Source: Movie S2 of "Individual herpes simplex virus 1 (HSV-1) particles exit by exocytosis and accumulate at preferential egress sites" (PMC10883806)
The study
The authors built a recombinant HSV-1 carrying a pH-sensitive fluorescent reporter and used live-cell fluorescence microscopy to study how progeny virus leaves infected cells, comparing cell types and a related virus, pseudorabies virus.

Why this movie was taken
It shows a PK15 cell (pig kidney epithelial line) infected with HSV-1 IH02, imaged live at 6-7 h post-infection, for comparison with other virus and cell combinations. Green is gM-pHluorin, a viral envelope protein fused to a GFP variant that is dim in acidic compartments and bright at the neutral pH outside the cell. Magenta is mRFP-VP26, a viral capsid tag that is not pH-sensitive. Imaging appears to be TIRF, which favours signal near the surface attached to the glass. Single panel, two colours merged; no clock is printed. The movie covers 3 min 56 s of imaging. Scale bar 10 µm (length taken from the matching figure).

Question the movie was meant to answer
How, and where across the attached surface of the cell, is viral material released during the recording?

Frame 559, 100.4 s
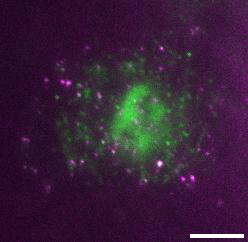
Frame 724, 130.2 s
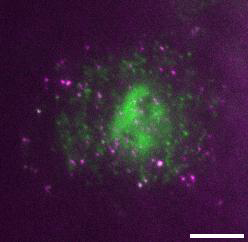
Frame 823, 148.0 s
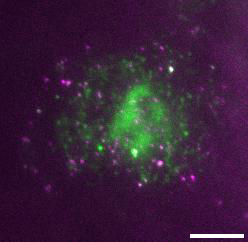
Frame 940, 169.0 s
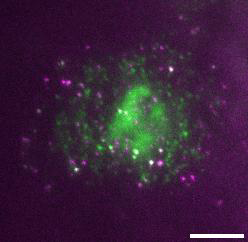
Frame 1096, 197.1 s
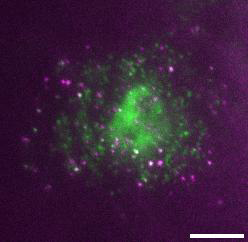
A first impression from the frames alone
The same spot flashes again over an already released particle. Seen (notes and sheets): the particle released at 99 s fades to mostly VP26, then both markers jump at the same place at 175.5 s. The particle that lit at 152-153 s is topped by a new gM rise at 207-210 s. Inference: a second vesicle may be delivered to the same point, which implies a local fusion site within otherwise scattered release. Alternatively, a recaptured, re-acidified virion is re-exposed. The second reading matters because bleached gM could not return, so it would show that part of the gM fading is reversible. The VP26 jump at 175.5 s favours a new capsid, but VP26 also rises at single-virion fusions.

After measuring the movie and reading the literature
A second virus release beside an earlier one
At two places under one infected pig kidney cell, a spot that had lit up and faded as virus came out lit up again 55-77 seconds later, more brightly, probably because a second virus particle came out within about a quarter of a micrometre of the first.

In one infected PK15 cell, both named spots do flash twice. Site A lights up in gM and VP26 at 99.4 s, fades, and flashes again at about 176 s; site B does so at 152.8 and 207.4 s. The second flashes are local: 1 of 146 and 0 of 141 other bright spots step at those moments. B is less clean, because capsids wandered there before.

Two limits come first. Capsids cannot be counted, because gM leaks into the red channel and VP26 itself jumps at single releases, and no pH test exists in this movie. An image test of one source against two gave mixed signs at A and B and wide scatter in controls, so it does not decide.

Are the flashes at the same point? At A they are 1.1-1.3 px apart, 0.20-0.24 um, without drift of the older particle. At B they are 0.4-0.8 px apart, unresolved. Ordinary releases also shift by 0.3-2.8 px as they fuse, so the offset alone does not prove two particles.

Brightness argues for two. In 2 of 2 sites the second gM rise is about 1.7-1.8 times the first. A recaptured, bleached virion should not return brighter, so reversible gM fading is unlikely (about 5%). The first flashes look like releases: gM reaches 100-112, above 13-54 in docked reference particles, and at A then fades faster than VP26. Against this, 3 of 42 release-like events have pre-flash gM of 90 or more, the first steps are weak compared with the median release, and the final brightness fits one virion. One virion approaching in stages therefore stays at about 25% at A. I put a second particle beside the first at about 65% (A) and 60% (B).

A dedicated fusion site is untested as a mechanism and weak as a statistic. After refitting, 1 pair in 45 events lies within 1.5 px (p 0.23-0.30), or 2 in 54 with a looser cut (p 0.05-0.09); within 2.5 px the result is mixed (p 0.001-0.07). Chance neighbours are not excluded.

The paper reports successive single releases at preferential sites in Vero cells, none in PK15, and Figure 4C appears to mark each of these spots once. Two of six inspected Vero sites look similar. In PRV-infected PK15 cells, releases favour LL5beta patches, which could bring two together. What is left as new is small: two timed examples in one cell.

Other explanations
1. One virion in stages: step 1 is a sudden approach to the glass, step 2 the real fusion. About 25% at A, less at B. FOR: equal rise in both colours at A step 1 (dG/dR 0.92), points a-c, and single releases that also shift about 0.3-2.8 px (PRV 'sharp jerk'), so A's offset alone does not prove two particles. The Vero spot (165,35) shows docking for tens of seconds before fusion. AGAINST: there the docked spot is VP26-dominated, unlike A; A's gM fades faster than VP26; B step 1 has dG/dR 1.86.
2. Recaptured, re-acidified virion re-exposed. About 5%. AGAINST: second peak brighter in 2 of 2 sites; no abrupt gM loss beforehand.
3. Focus change or pure axial motion of one particle. About 3%. AGAINST: 1 of 146 and 0 of 141 neighbours step; A's gM and VP26 rise by different factors, 2.7 and 1.8.
4. Two releases coinciding by chance (concerns why, not what). Not excluded. Refitted positions, pairs more than 10 s apart: within 1.5 px, 1 pair in 45 events against 0.26-0.35 expected (p 0.23-0.30), or 2 pairs in 54 against 0.36-0.52 (p 0.05-0.09). Within 2.5 px, 3 against 0.8-1.0 (p 0.04-0.07) or 6 against 1.0-1.4 (p 0.001-0.003); several of these are weak or moving spots and share members. Unrefitted, stricter lists gave p 0.02-0.20, the loosest p<0.01.

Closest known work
Nearest: PMC4256261 (PRV in PK15, 2014; opened): docking for seconds, fusion with a sharp jerk, released particles stay put, nearly always one particle per fusion, fusion most often near LL5beta patches, with about 80% near such patches quoted for other cargoes. Same cell line and reporter type; different virus; no same-spot repeat in the passages read.
PMC10883806 (source; opened): successive single releases build clusters in Vero; denies preferential sites in PK15.
PMC11406995 (HSV-1 and Rab6, 2024; opened): preferential egress sites follow the existing Rab6 route, in Vero. Its reference list names a 2015 study of fusion hotspots in endocrine cells (PMC4302205), which could not be opened.
PMC10002666 (preprint; opened): same statements as the source.
PMC4959669 and PMC11023632 (opened by keyword; no match).
PMC3838292 (tetherin and HSV-1; abstract only): particle retention.
Left as new: two time-resolved examples, in one PK15 cell with HSV-1, of a brighter second flash 55-77 s later within about 0.25 um of an earlier release.

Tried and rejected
One- versus two-source image fits: not usable, single-release controls span both signs. Capsid counting from VP26 steps: not usable, because of gM leak and severalfold VP26 jumps at single releases. Coincidence p<0.01 from the loose list: set aside, as the list includes arrivals and moving particles. The call-14 pair (169,143) at nominal 1.0 px is 1.6-4 px apart when fitted, depending on the window. gM centroid drift at A: biased by a neighbouring green patch, so VP26 preferred. Global focus, frame repeats and drift: not supported.

